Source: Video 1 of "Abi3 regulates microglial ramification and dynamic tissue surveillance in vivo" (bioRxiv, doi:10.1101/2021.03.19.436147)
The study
The authors compare mice with and without Abi3, a gene linked to Alzheimer's disease risk and expressed in the brain mainly by microglia. They examine macrophage spreading in culture, microglial shape in fixed brain, and microglia in living brain.

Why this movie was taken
It is the wild-type (Abi3-WT) example; a companion video shows Abi3-KO. The mouse carries one Cx3cr1-EGFP reporter copy, which labels microglia. It was unchallenged and awake on a treadmill, imaged by two-photon microscopy through a cranial window over primary visual cortex, fitted a week earlier. Single panel. Each frame is a maximum projection of a 50 µm deep z-stack (25 sections, 2 µm apart), taken every 90 s over 45 min. The paper states 30 time points; this file has 28 frames, and no clock or scale bar is visible. The black-red-yellow-white colours appear to show signal intensity (not explained in the paper). The brightest objects are mostly cell bodies; thinner structures are processes.

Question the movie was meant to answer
What do microglial cell bodies and processes do over the session, and how much of the tissue do they cover?

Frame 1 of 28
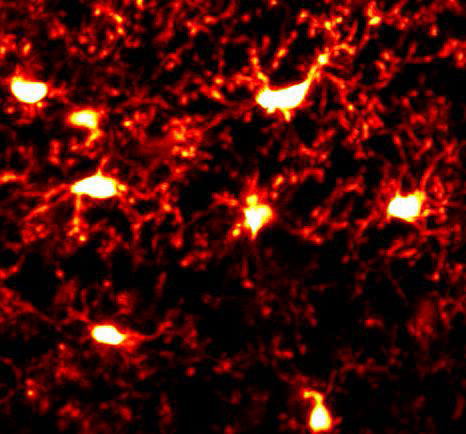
Microglia, the brain's resident macrophages, are tiling visual cortex here, each with a small cell body and a branched arbor that samples the surrounding neurons, synapses and vessels. EGFP from the Cx3cr1 locus fills their cytoplasm, so thick cell bodies saturate while thin processes are dim; neurons and vessels are unlabelled. In other studies, cell bodies mostly stay put while processes extend and retract within minutes. Blocking the purine receptor P2Y12 leaves this baseline surveillance intact but stops targeted outgrowth to damage (PMC5783715). Wakefulness brings a smaller surveyed area but faster tips than sleep, differences that need noradrenaline from the locus coeruleus (PMC10746140). Abi3 belongs to the microglial WAVE complex, which activates Arp2/3 to build branched actin, and surveillance in brain slices fails without Arp2/3 activity or the WAVE subunit CYFIP1 (PMC12993954). This wild-type population therefore sets the baseline for judging Abi3 loss.

The population looks ramified and surveillant: about eight well-separated cell bodies sit in a mesh of fine processes, with no clustering around a target that would suggest a local injury response. One cell has an elongated, curved body with stout processes at both ends, perhaps moulded around an unlabelled neuron or vessel. Process coverage is dense in the upper tissue and sparser below, where gaps may hold neuronal bodies, vessels or processes too dim to detect. Flattening 50 µm of depth overlaps neighbouring arbors, so territory borders are unclear, and motility cannot yet be judged.

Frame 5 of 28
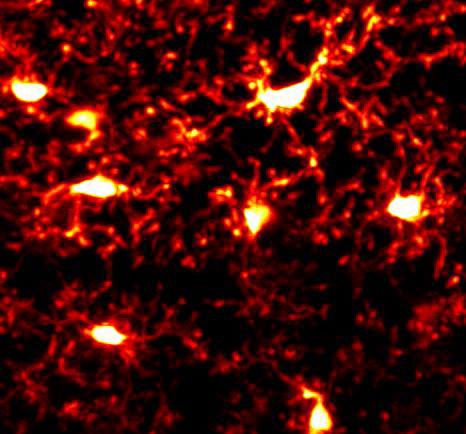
The microglia keep their cell bodies anchored while they rebuild their arbors, the expected pattern for surveillance. Over about 6 min every cell body holds its place, but many fine branches differ. The curved cell shows the clearest change: by 3 min a thin process runs from its underside to a bright node between it and the central cell, and it persists, while short projections appear at the cell's left end and a longer branch above that end fades. The central cell loses the knob on top of its body, and a branch from its upper side becomes more continuous toward the same node.

Local actin assembly probably drives the extensions and disassembly the withdrawals, letting each cell sample new tissue without migrating. The two arbors may meet at the node or merely overlap in depth, and small axial brain movement could alter some dim branches. Gains and losses look roughly balanced, with the lower tissue still sparse, and processes do not converge on one site as they would on an injury.

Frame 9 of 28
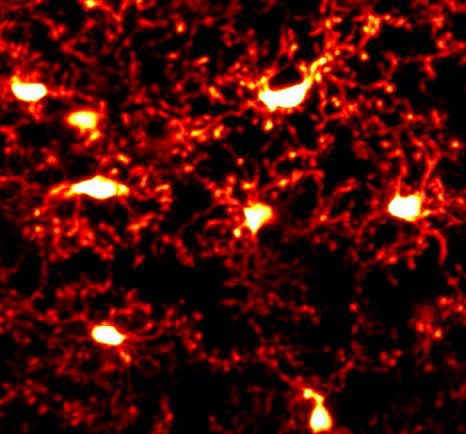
The microglia keep sampling by swapping fine branches on a more stable scaffold. The curved cell's link to the node proves short-lived: its continuity breaks within 90 s, the node dims by 4.5 min, and the central cell's branch remains as an arch that bends down beside the former site. A dim remnant of the curved cell's process still points along the old route at 6 min, so the end of the probe was lost more completely than its base. If the arbors touched, the contact lasted only minutes, in the range reported for microglial contacts with cortical dendritic spines, about 4 to 5 min (PMC9586953, PMC6220592); overlap in depth remains possible.

Turnover is uneven. The right-hand cell keeps its two ascending processes and hooked lower branch, and the lowest cell keeps a fine branch beyond its neck that was already present. The dim upper-left cell also keeps its hooked tail. Probably microtubules stabilise the trunks while actin drives the finer tips. Brief smearing midway suggests brain motion, so I discount changes seen only then.

Cell bodies remain anchored, and short processes now border the curved cell's concavity, fitting an unlabelled structure there. Losses and gains still offset each other, without convergence on one target.

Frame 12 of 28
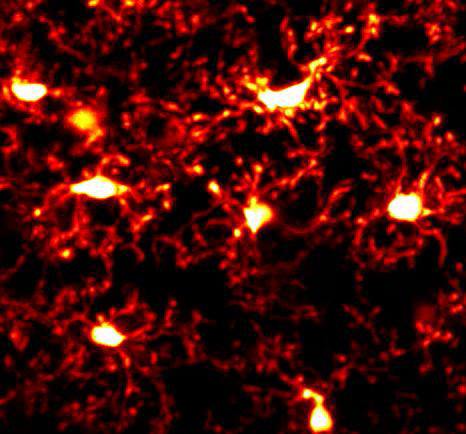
The microglia are re-probing tissue they left minutes ago, which shows that one region can be sampled repeatedly without a lasting contact. Beneath the curved cell the dim remnant of the earlier process strengthens within 90 s and again by 4.5 min, pointing toward the central cell's arch, so the cell refills and rebuilds an existing route. That arch loses some of its downward limb, and its upper end brightens near the former node; a renewed contact is not resolved.

The central cell also raises a process with a swollen tip, while its upper-left branch gathers into a bright bulb. A swollen end can belong to a tip that is exploring, touching something or retracting, and any targets here are unlabelled. The lower-left cell lengthens a descending process, and the lowest cell thickens a side spur on the fine branch beyond its neck. Probably local actin assembly and retraction are reallocating membrane among branches.

Above the curved cell, fine branches thin out and a dark space begins to open, the first loss here that is not matched nearby. Cell bodies stay anchored and no shared target emerges. The upper-left cell's late dimming and blurring may reflect axial motion.

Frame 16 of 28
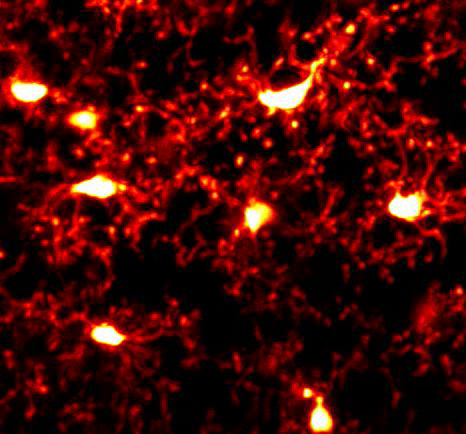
The microglia are withdrawing probes made minutes earlier while new ones form elsewhere, so sampling shifts around anchored cell bodies. The curved cell's underside process shortens into a cluster of stubby tips over the first 3 min, and by 4.5 min only a rounded spot remains below the body. The projections at its left end also shrink stepwise, leaving a smoother outline, and the tissue above that end keeps losing fine branches. Probably actin disassembly and actomyosin contraction pull these branches back; the spot could be a retracting tip or a process seen end-on.

The central cell loses its raised process, and its upper-left bulb breaks into smaller swellings. Its arch brightens again near the former node at 3 to 4.5 min, then fades, so that site is revisited but not held. The lower-left cell's descending process, lengthening earlier, loses its continuous outer part by 3 min, leaving an upper stub and fragments.

At the end a thin arc closes the curved cell's concavity, perhaps wrapping an unlabelled structure, but it needs confirmation. Simultaneous softening of fine branches suggests axial motion, so I would not read the last frame as a tissue-wide loss of coverage.

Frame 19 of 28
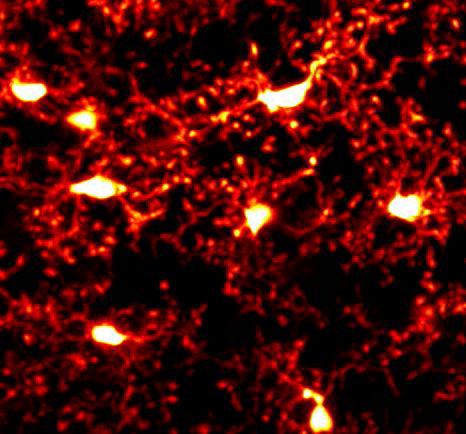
The microglia restore some probes at sites they recently abandoned, but the curved cell's side of the tissue is emptying. Above that cell's left end the fine branches become sparse, leaving a broad dark space, while its underside and the mesh nearer the body stay populated. Sustained withdrawal would explain this, though a slow change in depth could contribute.

The central cell's arch becomes more continuous within 90 s; by 3 min a bright swelling sits near the former node, and by 4.5 min it is a compact tip. This return strengthens the case for repeated sampling, although contact with the curved cell is still unresolved. The spindle-shaped cell to the left resolves two branches from its inner pole, one beaded and one forked, while the bright ridge between it and the central cell breaks into puncta. The right-hand cell pulls back the outer limb of its hooked branch, steady for over 20 min, while a neighbouring descending process lengthens with a swollen end. Local actin assembly and retraction probably redistribute these branches.

The arc across the curved cell's concavity lasts about 90 s, then largely disappears, so stable wrapping looks unlikely. Fine branches sharpen again and the dim upper-left cell recovers after a brief further dip, supporting axial motion in those frames. Cell bodies stay anchored, with no injury-like convergence.

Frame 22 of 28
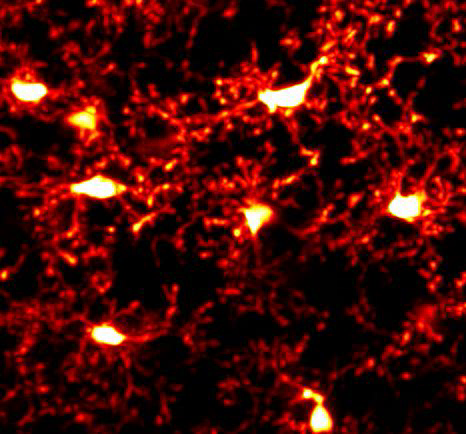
The microglia re-form an earlier meeting point, the strongest evidence so far that surveillance returns to particular sites. A thin process from the curved cell's underside reaches the former node by 3 min, where the central cell's arch already ended, and by 4.5 min the two look nearly continuous through a hooked junction. This repeats the link lost about 25 min earlier. A lasting cue or a shared unlabelled structure could draw both arbors there, but chance revisiting or overlap in depth would look similar.

Other branches are remodelled independently. The lower-left cell sends an ascending branch into a previously sparse gap: beads line up within 90 s, join into a continuous branch by 3 min, and the tip then forks. The spindle-shaped cell loses the descending tine of its forked branch between 1.5 and 3 min, leaving a thicker stub with a bright end, probably where retraction gathered cytoplasm. Its beaded branch fragments. The space above the curved cell's left end stays dark and loses a little more, so that withdrawal is not quickly refilled. Cell bodies remain anchored, so the cells shift local coverage by reshaping processes, not by migrating.

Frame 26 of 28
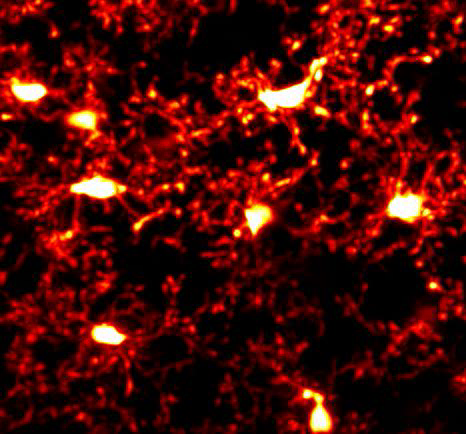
The microglia hold their re-formed meeting point for a few minutes and then part, leaving both arbors beside it. At 90 s the hook has straightened into a swollen tip that still joins the node by a thin link, and the two remain close at 3 min. A narrow gap opens by 4.5 min and is clear at 6 min, with the curved cell's process ending in a bright tip just short of the central cell's arch. Retraction of only the terminal segment, probably by local actin disassembly, would explain this better than withdrawal of either whole branch, though a shift in depth could also hide a thin bridge.

Elsewhere, the lower-left cell keeps its ascending branch through 90 s, then breaks it into a knot and fragments, while a thin descending process, already faintly traceable at the start, strengthens and gains a swollen end by 4.5 min. The curved cell gains bright swellings beside its ascending trunk and below that end, both lasting at least 90 s. The space above its left end remains sparse. Cell bodies stay anchored. Brief smearing at 3 min affects all cells together and recovers, so it reflects brain motion rather than a collapse of coverage.

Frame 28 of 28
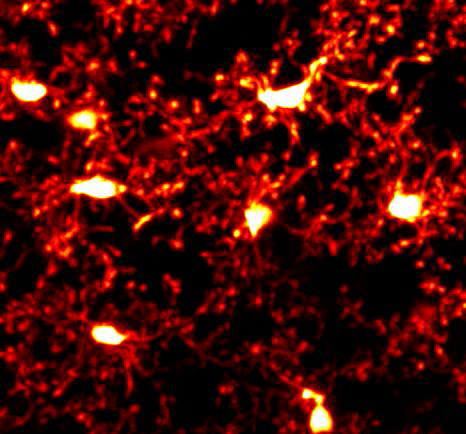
The curved microglia pulls back the end of its underside process while strengthening a branch on its other side, so it redirects sampling without moving its body. Within 90 s the swollen tip gives way to a thin fork nearer the body, and by 3 min the fork has faded to a shaft about four-fifths of its former length. The gap to the central cell's arch roughly doubles while that arch holds its place, so the separation comes from one partner. The inner shaft stays bright, so the cell withdraws the tip and keeps the branch that carried it.

Beyond the ascending trunk, a dim, beaded route becomes a continuous link by 90 s and a much brighter branch by 3 min. Because this route was already traceable, cytoplasm is probably filling or thickening an existing process, though a depth shift or a neighbour's branch could contribute. A side arc around a dark, unlabelled space appears midway and then breaks up.

Across about 40 min, anchored cell bodies and steady exchange of fine branches fit baseline surveillance. Total coverage stays near its starting level, but the space above the curved cell's left end never refills, so one patch lost more than it regained. Abi3's contribution requires the knockout comparison.

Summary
Wild-type microglia survey awake visual cortex by holding their cell bodies in place while extending and retracting fine processes, so coverage shifts without migration. About eight cell bodies stay anchored through about 40 min, and thicker features, such as the right-hand cell's ascending processes, outlast finer branches. Probably local actin assembly and disassembly drive this remodelling.

The curved cell sends a process to a node beside the central cell by 3 min and loses the connection by 7.5 min, keeping a dim remnant. It strengthens that route by 16.5 min, retracts by 21 min, and rebuilds a nearly continuous bridge at 31.5 min. The bridge thins and opens between 34.5 and 37.5 min, and by 40.5 min the process has lost its tip but kept its shaft, while another branch on the cell's right brightens. Meanwhile the tissue above the curved cell's left end empties from about 12 min and does not refill. The lower-left cell raises a forked branch by 31.5 min that is in fragments by 37.5 min. Processes never converge on one target, so nothing resembles a focal injury response.

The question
The movie answers most of this. Cell bodies stay anchored (compare frames 1, 9, 19, 22 and 28). At one fixed brightness cut-off, processes and cell bodies fill 32 to 37% of the projected field, apart from the smeared frame 24. About 17% of the process area is gained and 17% lost every 90 s, and about three quarters of the field is touched at some time. These numbers depend on the cut-off and on flattening 50 µm of depth, so the steadiness matters more than the values.

The steady total hides local shifts. Above the curved cell's left end, cover falls from about a third to about an eighth (frames 1, 12, 19, 22, 28), while the sparse lower half rises from about 20% to 25%. A slow depth change could contribute, although cell bodies show no matching trend.

At the same cut-off the companion knockout movie fills about 20%, exchanges 14% per step and touches 38%. The direction fits reduced surveillance, but it is one field each, with fewer cell bodies and unknown display scaling.

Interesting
1. The curved and central cells repeatedly approach the same node (frames 5, 22). A lasting cue, a synapse or mutual contact could attract them. Elsewhere, microglia touch a given spine about once an hour for about 5 min (PMC6220592), so a return after 25 min may not need a special cue. Revisiting is fairly certain, contact uncertain. Two-colour microglia, labelled synapses and unprojected stacks would test this, with randomised revisit rates as the control.

2. The patch above the curved cell's left end empties over about 15 min and stays sparse (frames 9, 12, 19, 28). Sustained withdrawal from one territory is likely; slow depth drift is the main alternative. A vessel label as a depth reference and unprojected stacks would separate them.

3. The curved cell's right branch brightens by 40.5 min along a route dimly traceable throughout, which suggests filling or thickening of an existing process, or joining a neighbour's. Confidence is moderate for the route, low for the mechanism. Sparse membrane and cytoplasmic labels, with an actin reporter and faster imaging, would separate these.

